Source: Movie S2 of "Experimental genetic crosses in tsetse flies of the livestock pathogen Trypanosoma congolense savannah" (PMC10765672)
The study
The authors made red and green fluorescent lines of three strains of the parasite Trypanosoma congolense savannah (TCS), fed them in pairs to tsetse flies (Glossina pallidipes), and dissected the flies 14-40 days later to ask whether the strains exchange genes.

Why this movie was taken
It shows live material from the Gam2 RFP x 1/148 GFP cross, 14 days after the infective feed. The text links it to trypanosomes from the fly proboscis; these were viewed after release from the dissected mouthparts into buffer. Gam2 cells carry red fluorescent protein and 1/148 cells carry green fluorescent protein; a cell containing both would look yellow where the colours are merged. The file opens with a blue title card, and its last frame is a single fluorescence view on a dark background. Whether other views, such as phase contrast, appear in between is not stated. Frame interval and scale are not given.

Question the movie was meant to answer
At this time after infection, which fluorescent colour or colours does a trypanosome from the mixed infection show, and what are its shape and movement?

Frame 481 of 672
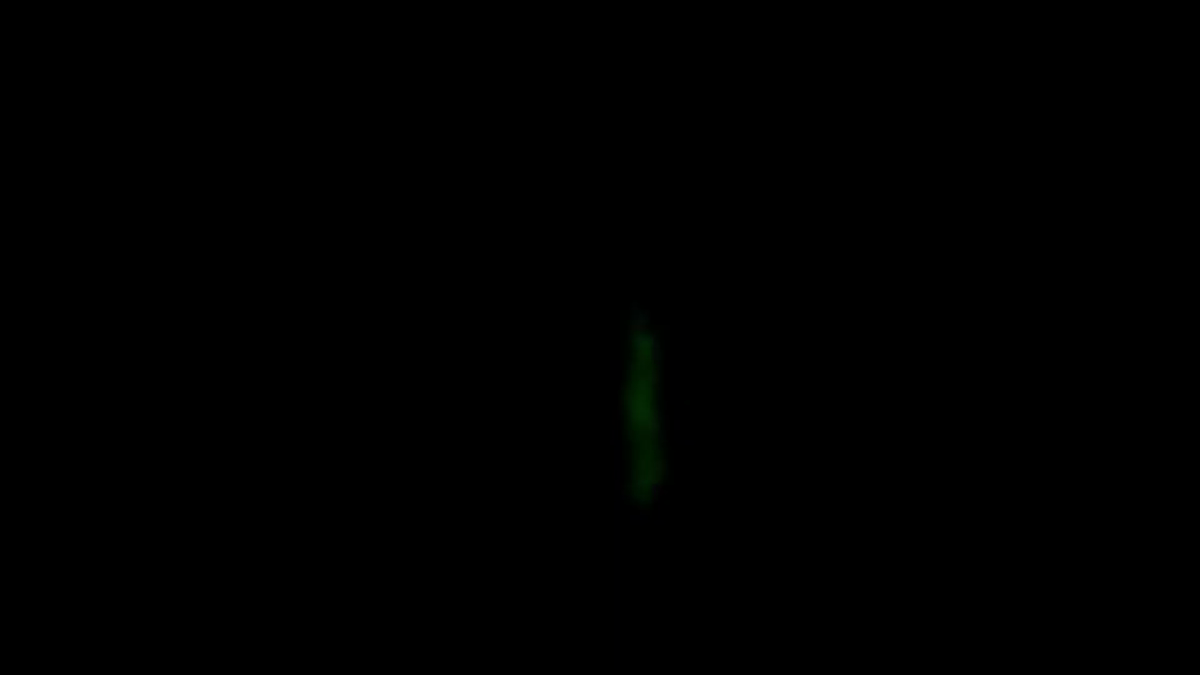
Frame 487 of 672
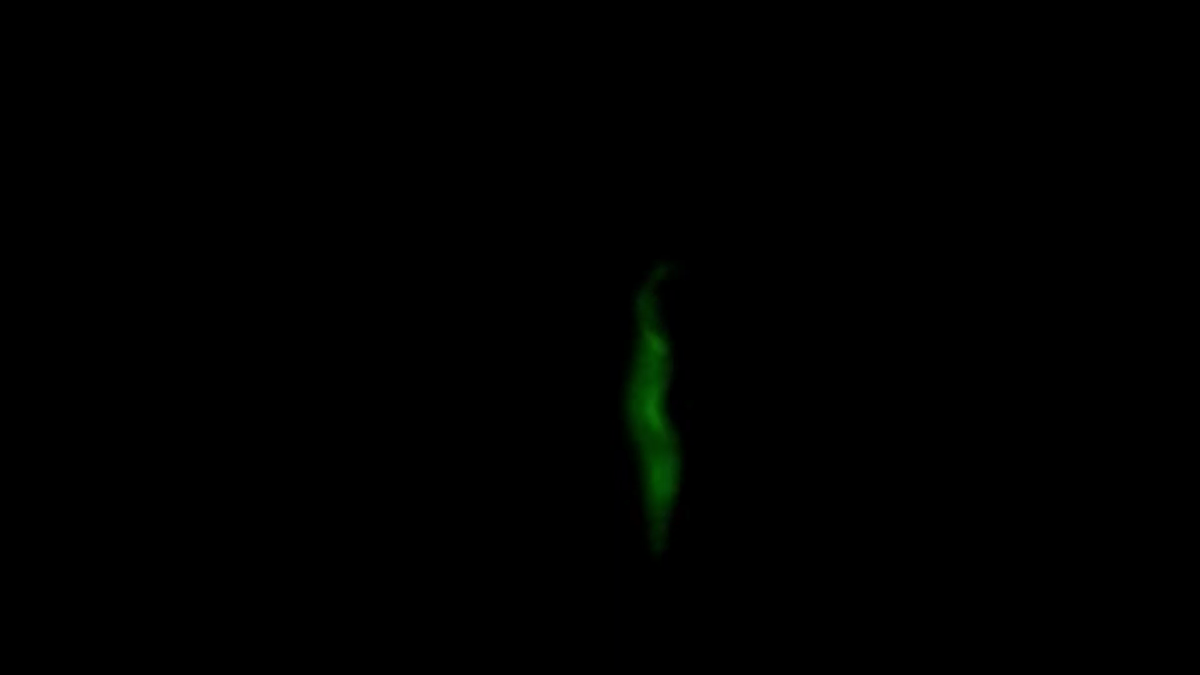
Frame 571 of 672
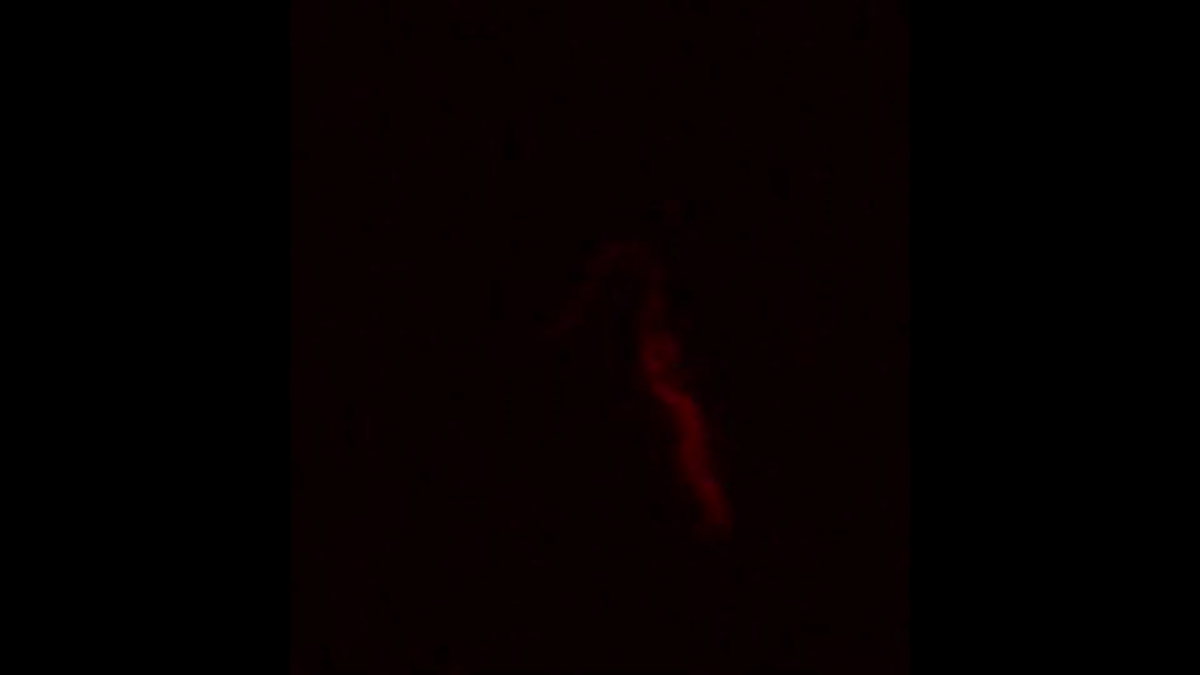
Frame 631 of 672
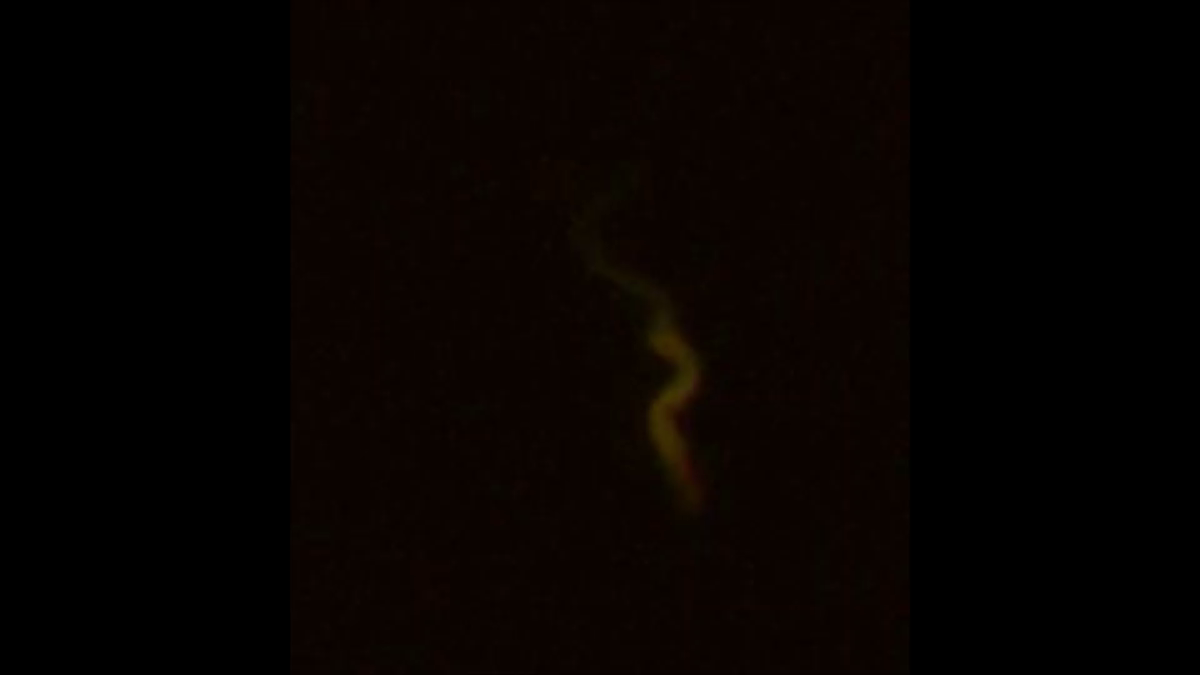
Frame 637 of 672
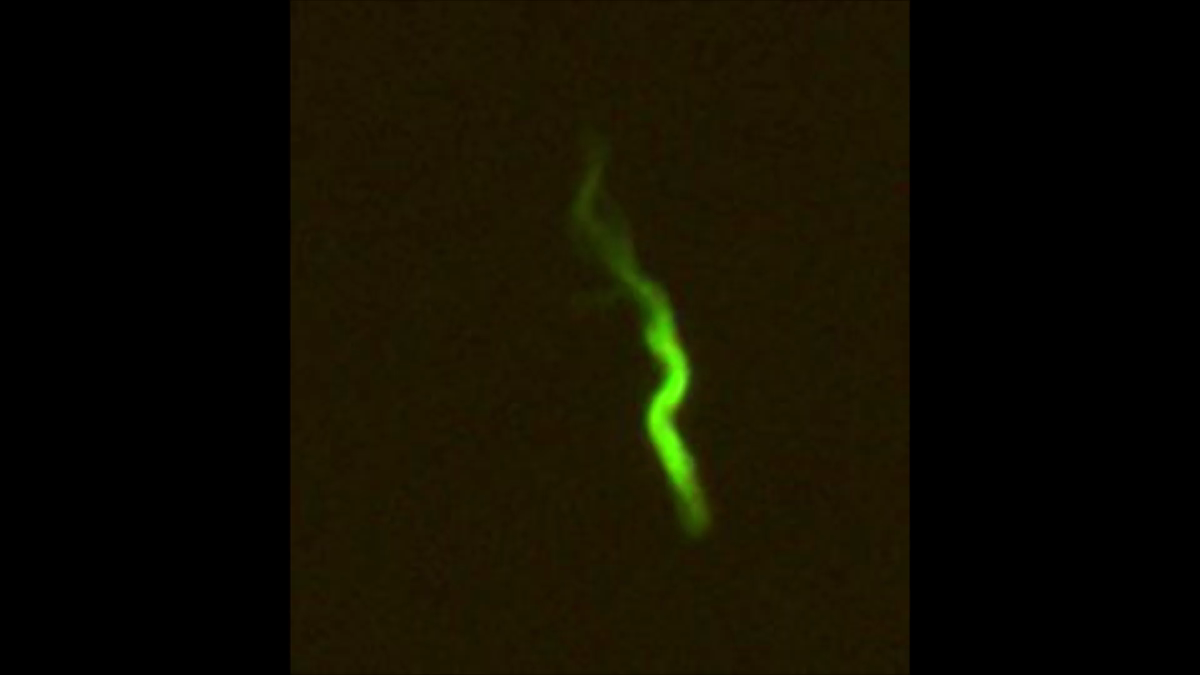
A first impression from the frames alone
A dual-reporter trypanosome appears to be a long body with a shorter one alongside, and neither is a single-colour parent. Frames: GFP (487-555) and RFP (571-629) each outline a similar body from the rear into the slender end, and the two signals overlap in the combined views (631-667). RFP is present on both sides of the forward gap (611), and both margins carry both signals at 655-667. Phase contrast shows paired strands and a second thread at the junction. Knowledge: each parent makes only one reporter, and trypanosomes divide lengthwise with a second flagellum. Inference: a dividing dual-reporter cell, probably with a small daughter tethered along it, fits best. If so, the reporters may be inherited rather than briefly shared, but a recently fused pair sharing cytoplasm is not excluded. The background announces a dual-reporter cell but not this two-part structure.

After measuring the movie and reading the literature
Two-coloured trypanosome with second flagellum: dividing or fused
One tsetse-fly parasite carrying both parents' fluorescent colours has a second flagellum and perhaps a short second body, but the authors' own movie caption already says it is either dividing or newly fused, and the movie cannot decide which.

The tests that would settle this (nuclei, kinetoplasts and flagella counted, bleaching, matched single-colour controls, genotyping) were not done on this cell and cannot be done from the movie. Everything below concerns one cell.

It is a long trypanosome released from a tsetse proboscis 14 days after a mixed feed. Both reporters are seen: the same body appears in 13 of 13 GFP, 11 of 11 RFP and 7 of 7 combined images. In Movie S5 a green-only region leaks about 1% into red, and in Movie S2 red dips across the body where green is flat. Against this, the red/green ratio is nearly constant along the body, and published green cells show faint red. Leakage or autofluorescence is unlikely, not excluded.

A second thread is clear at one junction in 23 of 32 sampled phase images and faint or hidden in 9. It contains GFP.

The short second body is not established. Phase contrast shows an extra strand with an oval eye, but a blunt end stands clear in only about 5 of 32 images. Red splits into two margins in 3 of 7 combined images and weakly or not at all in the rest; GFP splits in 0 of 20. Cells with one nucleus in Fig. 3B-D show the same twin red rails around a filled green interior, so the red gap does not count bodies.

Division is the likeliest reading, about 60%, and is inferred from the second flagellum and from known asymmetric division in this species. Recent fusion stays open at about 22%. The step from division to inherited reporters fails: T. brucei cells that merely exchanged proteins kept proliferating and lost the second colour after about three days, and flagellar fusion also happens in flies. Two of five other movies show dual-colour two-part forms, but none shows this strand arrangement.

The source paper already has the core. Its Movie S2 caption says the projecting flagellum suggests either a replicating cell or a recent fusion. I viewed all eight numbered figures; they show replicating yellow cells, a fusion-like cell and short-plus-long pairs, and I recognised none as this cell. A presumably dividing yellow T. brucei cell at day 14 was published in 2008. All that is left is one unidentified strand in one cell. A DNA stain would show whether it is a daughter; genotyped clones would be needed to show inheritance.

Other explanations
1. Recently fused pair with mixed cytoplasm, about 22%. For: named in the caption; Fig. 4D shows a dual-colour cell with two anterior ends; the authors attribute in vitro yellow cells to cytoplasmic exchange. Against: colours are mixed along the whole body, which only excludes a very fresh fusion.
2. One cell with a loose flagellum or flap, about 10%. For: GFP is unsplit in 20 of 20 images; twin red rails also occur in single-nucleus cells (Fig. 3B-D). Against: the anterior undulates as if it has its own attached flagellum (caption).
3. Green cell with red leakage or red autofluorescence, about 6%. For: near-constant red/green ratio along the body and in the thread; faint red in published green cells. Against: 1% leak in S5; red and green cross-profiles differ.
4. A red and a green parent lying together, about 2%. Against: S4 and S5 show separate colours, not seen here in any of 7 combined images.

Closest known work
Nearest: PMC10765672 (opened, source), same cell and same two explanations; left over as new is only the extra blunt strand in this one cell, of unknown identity.
PMC5957336 (opened in passages): T. congolense asymmetric division with a small tethered daughter, also in the proboscis; no mixed colours.
PMC3384477 (opened in passages): dividing cells and long-plus-short pairs from the proboscis; fixed, one strain.
PMC2276490 (opened in passages): yellow T. brucei epimastigote with two kinetoplasts, presumably dividing, at day 14 of a cross; different species, hybrids genotyped.
PMC4870996 (opened in passages): T. brucei flagellar fusion gives transient yellow cells that still proliferate.
PMC11796343 (opened in passages): T. brucei flagellar fusion in the fly midgut and proventriculus.

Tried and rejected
Fluorescent splitting as proof of two bodies: red splits in 3 of 7 combined images, GFP in 0 of 20, so rejected. The same test finds the red split in the same combined images, so it can detect one, though red and green sharpness may differ. Leakage as the main source of red: disfavoured (1% in S5, different cross-profiles) but not excluded. Repeats and gain jumps checked: most frames are repeats (63 distinct phase, 13 GFP, 11 RFP, 7 combined), and display levels change at about 603, 637 and 655. Skeleton lengths (565-697 px) were unreliable and not used. Red signal in the thread is weak, about 4 against SD 1.3-1.4, and chosen as a maximum along a column, so it is not claimed.

